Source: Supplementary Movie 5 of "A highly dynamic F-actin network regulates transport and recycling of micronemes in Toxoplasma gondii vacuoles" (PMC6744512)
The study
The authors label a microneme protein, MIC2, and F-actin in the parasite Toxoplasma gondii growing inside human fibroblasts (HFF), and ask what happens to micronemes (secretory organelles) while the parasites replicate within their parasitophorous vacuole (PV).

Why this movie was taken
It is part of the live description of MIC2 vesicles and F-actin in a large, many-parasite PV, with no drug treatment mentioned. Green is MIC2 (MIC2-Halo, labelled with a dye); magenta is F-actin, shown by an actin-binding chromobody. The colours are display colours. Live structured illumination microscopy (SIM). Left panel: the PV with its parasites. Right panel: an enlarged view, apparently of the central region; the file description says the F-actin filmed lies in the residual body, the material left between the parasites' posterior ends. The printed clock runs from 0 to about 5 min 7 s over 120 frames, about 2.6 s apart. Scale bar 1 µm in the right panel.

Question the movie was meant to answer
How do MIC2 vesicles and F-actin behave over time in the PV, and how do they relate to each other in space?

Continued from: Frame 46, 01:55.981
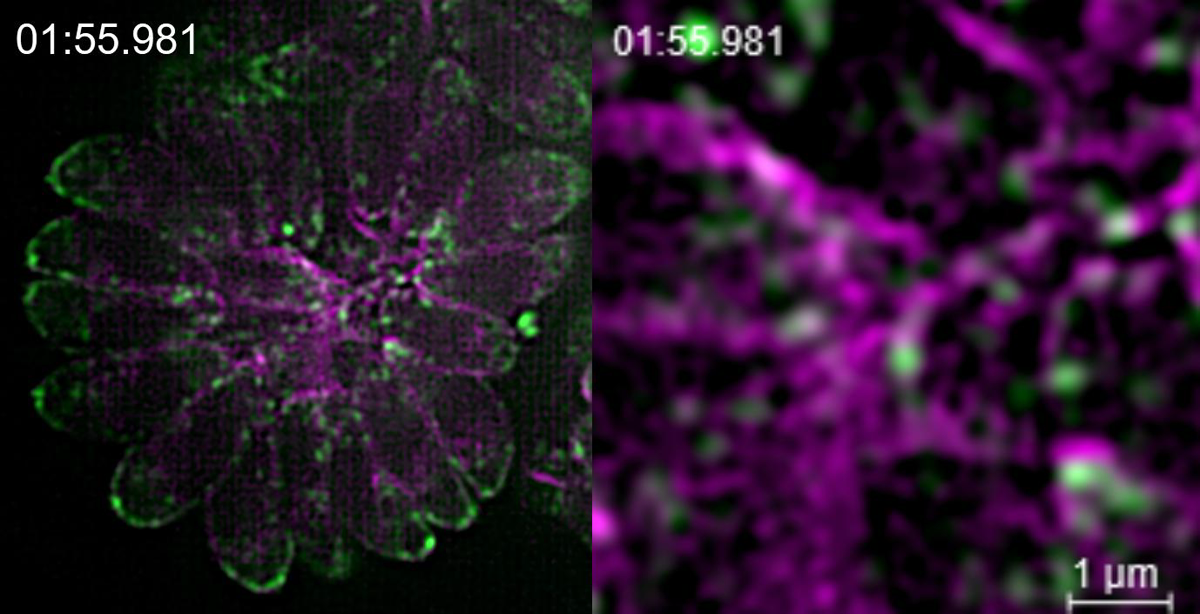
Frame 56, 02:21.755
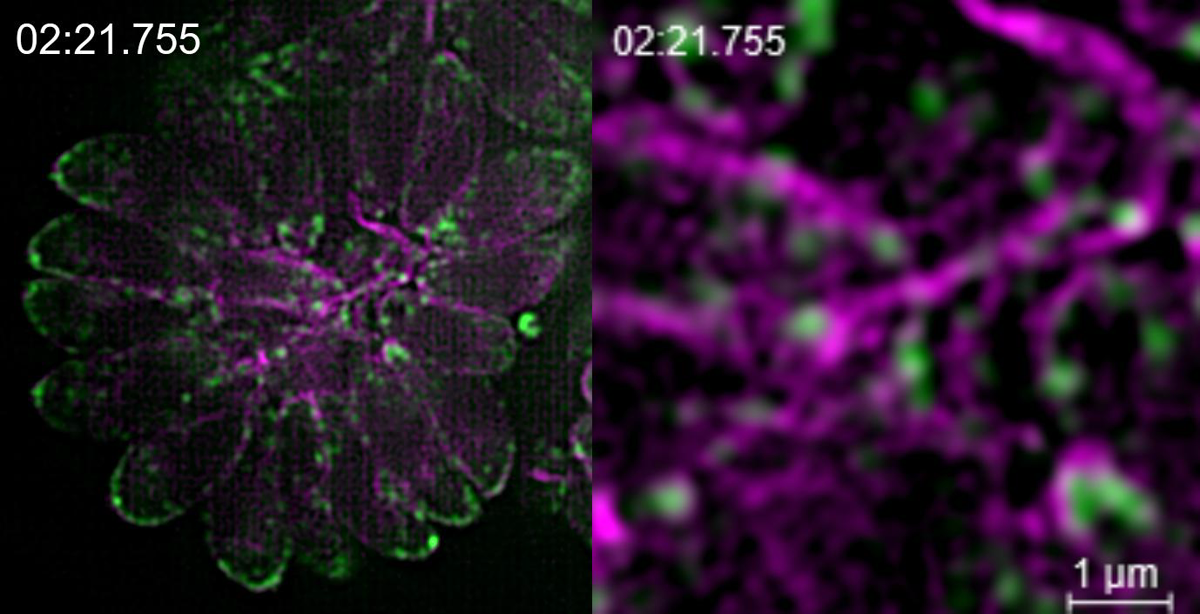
The residual body's actin consolidates its central link: the beaded oblique strand becomes continuous by about 2:09, then straightens into a cable crossing the mesh. From 2:14 the upper cable bends down to its outer end, and the lost side cable reappears at the opposite side, so parasite bases are again bridged across the centre. Progressive straightening suggests bundling under tension, perhaps from myosin, though some cables may be coming into focus.

The stacked MIC2 pair does not follow. The strand's inner end leaves the upper punctum and runs into the mesh, while the punctum stays within about 0.2 µm and elongates toward its partner, probably two adjoining vesicles. The punctum where the side cable had faded holds its place and is contacted again. The one at the outer junction barely moves as actin reorganises around it, so vesicles can sit at cable junctions without travelling. The brightest cluster spreads into an arch beneath its F-actin patch, supporting several vesicles there. No sustained run appears.

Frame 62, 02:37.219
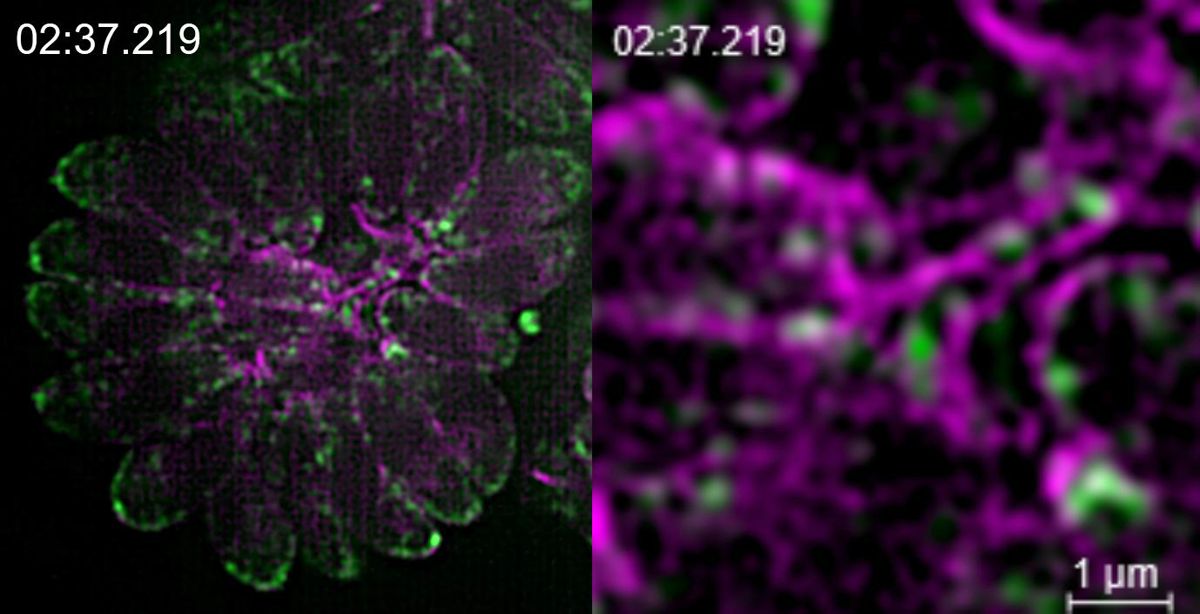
The residual body's central cable is opening into a branched frame. The gap near its outer end spreads inward, so by 2:37 two strands run side by side, while branches drop from the inner half. Unbundling or lateral pull on crosslinked filaments could do this, though a tilted bundle resolving in focus would look similar. Around the parasite across the cleft, F-actin fragments join into a smooth arc by about 2:32, probably peripheral actin.

Near the base of a parasite on the opposite side of the residual body, a bright MIC2 focus resolves into two by about 2:32. One part stays; the other moves about 0.4 µm toward the centre by 2:37, with its fastest step of 0.3 µm in 2.6 s, while F-actin lies between and beside them. The two dimmer peaks add up to the original one, so a cluster of vesicles has probably come apart. Other MIC2 foci nearby do not shift with it. The vesicle at the outer junction also moves, about 0.4 µm inward over 13 s, but the cable's bend shifts the same way, so it is more likely carried with it. The stacked pair and the rim punctum stay put as actin outlines them, again favouring confinement, and the vesicle at the side cable holds its place as that link strengthens.

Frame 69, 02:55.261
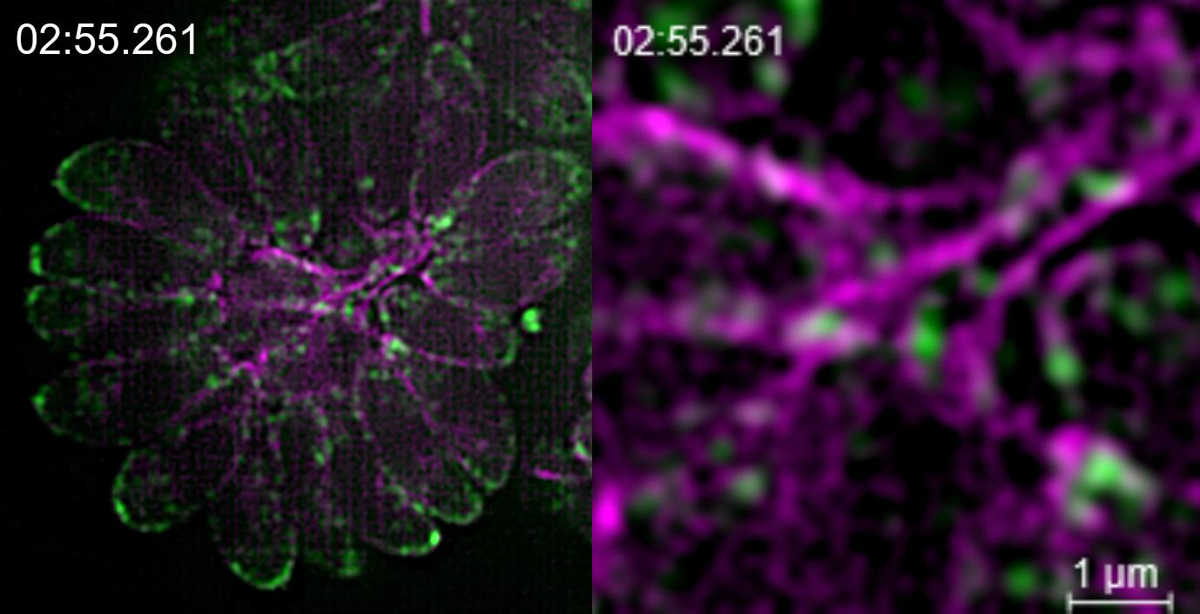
The residual body's two side-by-side strands are becoming separate, straighter cables, while their outer connection shifts. The strand nearer the cleft forms a hook beside the stacked MIC2 pair by about 2:42–2:45, then straightens into a cable running outward past the junction by 2:50 as its inward branch weakens. The bent upper cable largely disappears from view by 2:55, and the other strand extends inward to the vesicle at the side cable. Tension on rebundling filaments could produce this straightening; the upper cable's abrupt loss may be focal.

The MIC2 vesicle that separated from its cluster continues toward the centre, overlapping F-actin more as it goes, and by 2:50 is about 0.9 µm from where the cluster began to come apart; it then stops and slips back slightly. At a few hundredths of a micrometre per second, this could be slow transport or the pull of moving mesh. The outer-junction vesicle instead shifts back outward by about 0.2 µm and flattens along the straightening cable, which fits passive coupling to the network. The stacked pair stays almost in place as its actin border opens, and the rim punctum also persists as the peripheral arc fragments. The side-cable vesicle moves only about 0.1 µm while gaining F-actin contact, so for these vesicles filaments reorganise around them more than they travel.

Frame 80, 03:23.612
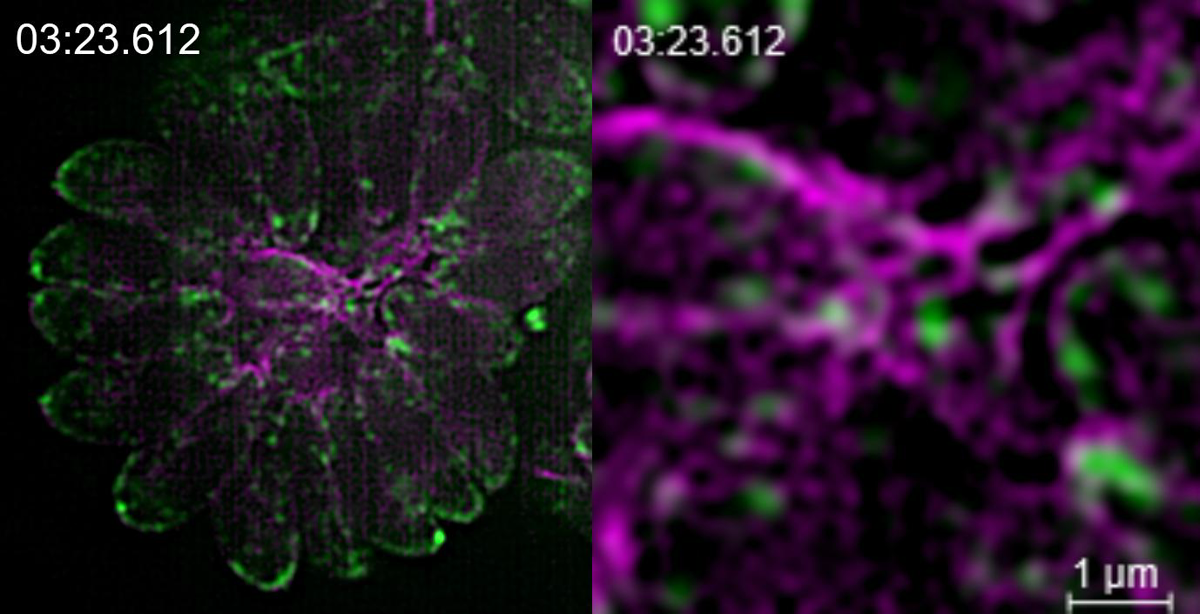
The residual body's actin switches its central link to the thick cable under one parasite's base. The strand that reached the side-cable vesicle loosens into mesh between about 3:00 and 3:10, while the thick cable, blunt-ended at 3:10, becomes continuous with the outer strands by 3:18–3:23. These form a fork around an elongated gap. Rebundling onto a shared junction, perhaps under myosin tension, would explain this, with focal drift possible. The straightened strand beside the cleft bends along the neighbouring parasite's base by about 3:05, so its straight form was temporary.

The MIC2 vesicles do not follow the switch. The stacked pair stays within about 0.2 µm, and the side-cable vesicle holds its place as actin changes from a strand to a loose ring around it. Across the cleft, peripheral F-actin sharpens and then dims, while MIC2 lengthens along the rim. The brightest cluster also stays put as its F-actin patch largely fades by 3:23, so that patch is probably not its only anchor.

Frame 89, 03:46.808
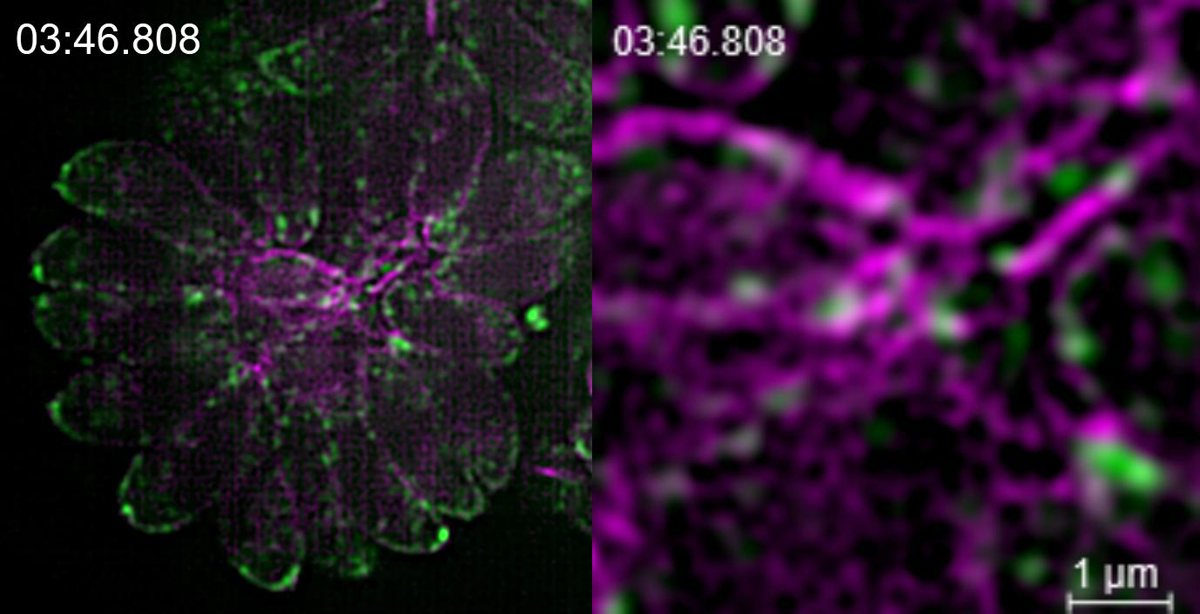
The residual body's actin detaches from the neighbouring parasite's basal side and straightens into a stout cable. The branch curving beside the dark cleft fragments by about 3:36. The outer strand then lines up with an oblique strand from the side-cable vesicle, forming a near-continuous link at 3:39–3:41, but by 3:47 a gap leaves it as a separate rod. Rebundling followed by release under tension could do this; a parasite outline also emerges farther out, so focal drift may contribute. The thick cable persists, but its central connection thins.

A MIC2 punctum at the rod's inner tip was already there before the rod formed, so actin reorganised beside it rather than delivering it. The stacked focus stays put until 3:41, then shifts only about 0.1 µm as it dims and gains F-actin overlap. The side-cable vesicle holds its place as actin gathers around it. The brightest cluster hardly moves while an F-actin patch returns at its inner end, so that contact is intermittent. No sustained run appears.

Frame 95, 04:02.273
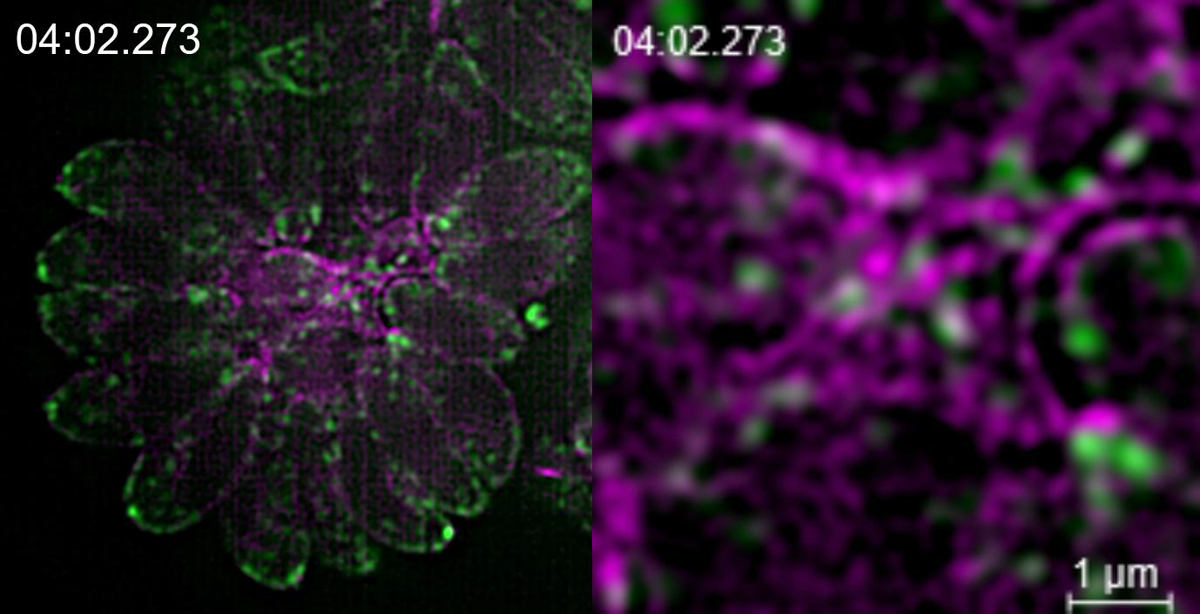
The residual body's actin rod bends around the neighbouring parasite's basal end, so its detachment was temporary. The rod frays and curves from about 3:52, and by 4:02 it is an arc that continues down beside the dark cleft toward the F-actin patch at the brightest MIC2 cluster. A second arc inside the cleft, probably parasite peripheral actin, sharpens in parallel. Loss of tension with rebundling along the base could cause this, but both arcs and the rim punctum sharpen together while outlines at the top of the vacuole fade, so focal drift contributes.

The MIC2 vesicles at the rod's two ends do not follow it. The inner one moves only about 0.2 µm and flattens as the tip withdraws. The outer one shifts about 0.3 µm away from the bending cable into an F-actin-poor gap, arguing against stable attachment. Between them, another punctum gains actin overlap as the cable approaches. The stacked and side-cable vesicles stay nearly in place. The brightest cluster again resolves into two adjoining foci.

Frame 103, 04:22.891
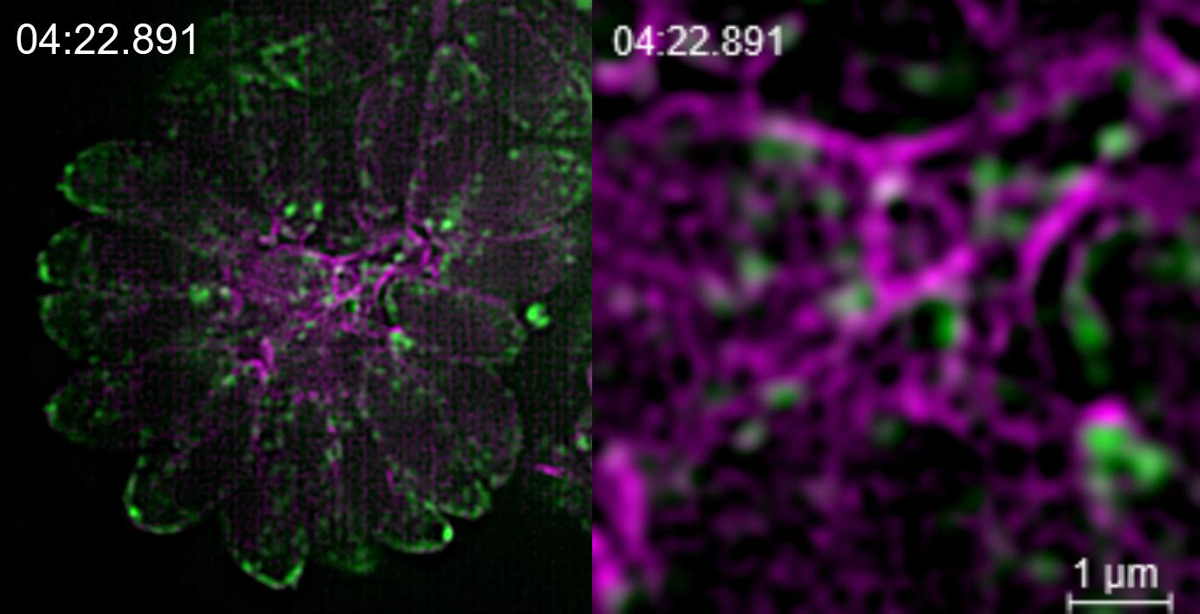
The residual body's actin condenses from mesh into an open frame of cables linking the parasites' bases. The thick cable under one parasite's base meets an outer arm in a V by about 4:15. A strand below its apex then clarifies, and by 4:23 an oblique band runs past the side-cable vesicle, closing a loop. Bundling under tension, perhaps from myosin, would pull filaments into such straight, jointed cables; parasite outlines also sharpen at the top of the vacuole, so focal drift contributes. The arc bordering the dark cleft loses its lower part, while its upper part straightens into a stout bar.

The MIC2 vesicles stay nearly in place. The stacked focus loses most of its F-actin overlap from about 4:12 and sits beside a dark pocket, yet shifts only about 0.1 µm, so dense actin overlap is not needed to hold it. A punctum with both signals sharpens at the V's apex without a visible approach, perhaps coming into focus. The MIC2 along the parasite's rim persists as its peripheral F-actin dims.

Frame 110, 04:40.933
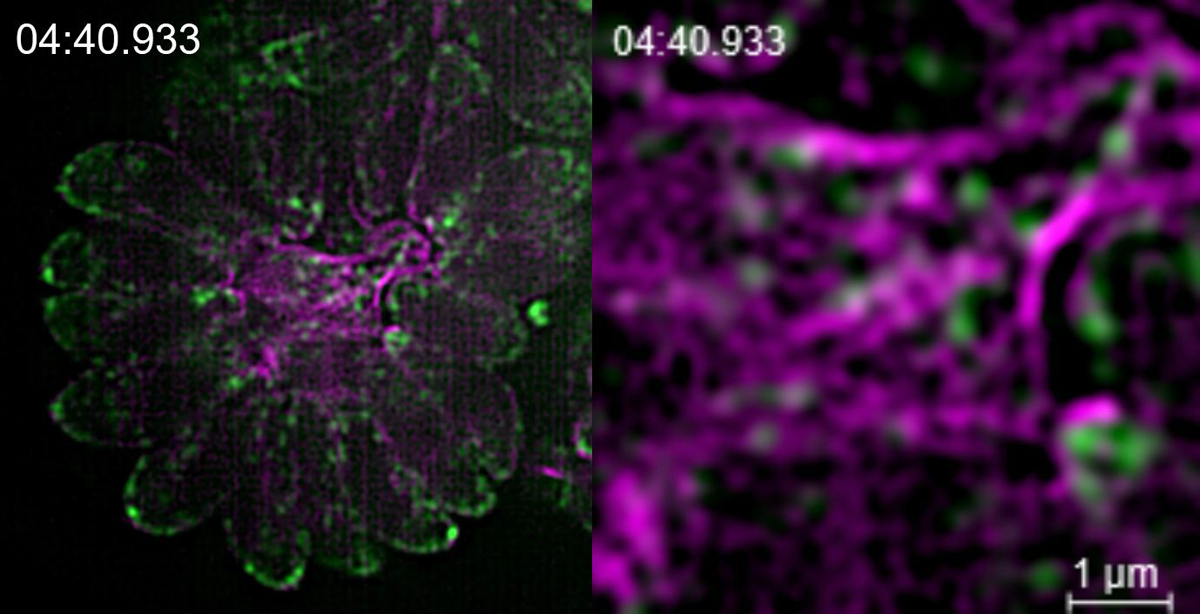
The residual body's actin loosens inside while its edge cables consolidate along the parasites' bases. The oblique band past the side-cable vesicle strengthens at 4:25, then opens into mesh by about 4:33, so the loop it closed lasted only seconds. The V flattens by 4:41 into a smooth cable under one parasite's base. Beside the dark cleft, the bar extends down to the brightest MIC2 cluster by about 4:33, then its lower part thins. Filaments may be rebundling under tension along the bases, though parasite basal outlines also become clearer near the vacuole's centre, so focal drift contributes.

The side-cable vesicle stays put as its band disperses, again favouring confinement over transport. The stacked focus shifts only about 0.1–0.2 µm and elongates. At the former V apex, MIC2 fades, leaving mainly F-actin, so that overlap was transient. The brightest cluster rounds up beneath a broader F-actin cap, while MIC2 along the neighbouring parasite's rim persists. No vesicle makes a sustained run.

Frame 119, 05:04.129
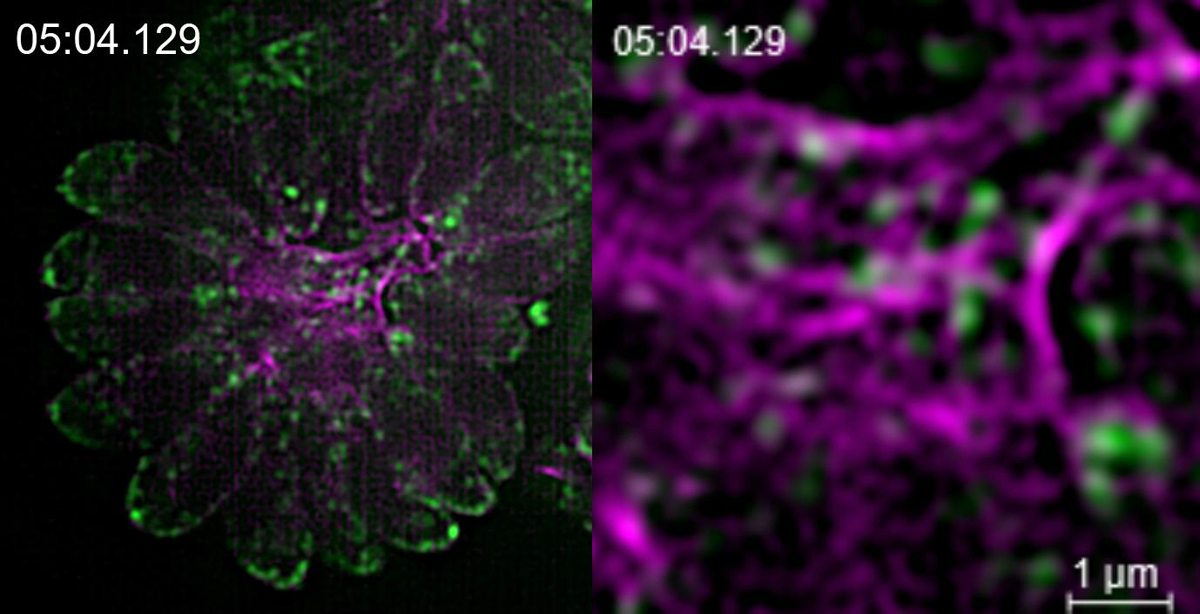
The residual body's actin consolidates into a continuous cable along the neighbouring parasite's basal end, while the thick cable under the other base thins and frays. The bar beside the dark cleft regains its lower part by about 4:49 and curves along the cleft's length by 4:54. Meanwhile, strands within the central mesh merge into two roughly parallel bundles by 5:04. Filaments probably rebundle along whichever path carries tension, with focal drift still possible.

The brightest MIC2 cluster loses most of its F-actin cap from about 4:54 but shifts only 0.1–0.2 µm, so dense actin contact again proves unnecessary to hold it. Across the cleft, the MIC2 crescent compacts into a rounder focus. The stacked focus stays put as strands reform beside it; a nearby punctum merely elongates. Over five minutes, MIC2 vesicles and F-actin repeatedly touch and separate. Most followed vesicles in the residual body fit confinement in a changing mesh, but the earlier back-and-forth runs along a parasite's flank show that MIC2 vesicles here can also travel. Runs completed within the 2.6 s between frames, or out of section, would be missed. Apical MIC2 caps persist.

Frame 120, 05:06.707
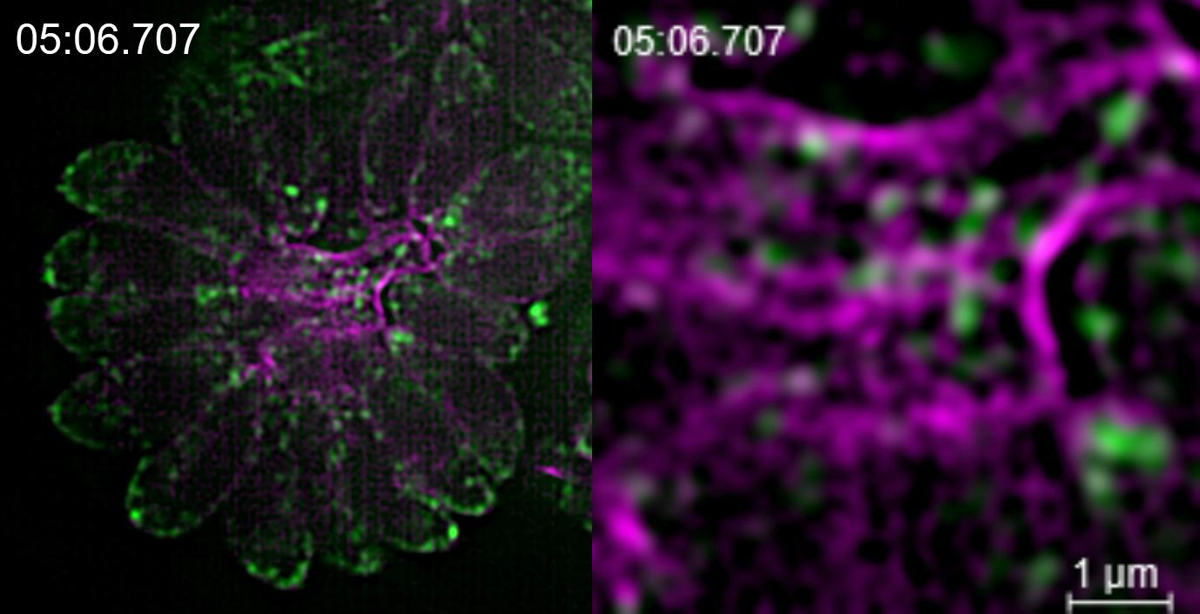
The residual body's actin keeps its cables along the parasites' bases while the finer strands between them loosen. In this single 2.6 s step, the two parallel bundles in the central mesh fray into shorter, slightly dimmer pieces, so they were short-lived or partly frame-to-frame fluctuation. The cable beside the dark cleft persists and now curves smoothly around the neighbouring parasite's basal end, while its branch toward the outer MIC2 punctum fades. Filaments bundled along a parasite's base may be better supported than those crossing the mesh, though one frame cannot separate turnover from a slight focal change.

The outer MIC2 punctum stays put without that branch, and the central puncta shift by about 0.1 µm or less as the bundles beside them loosen. Weak MIC2 against the cable's inner side brightens with no visible approach. The movie ends with the residual body's vesicles held locally in a changing mesh, and this last step shows no run.

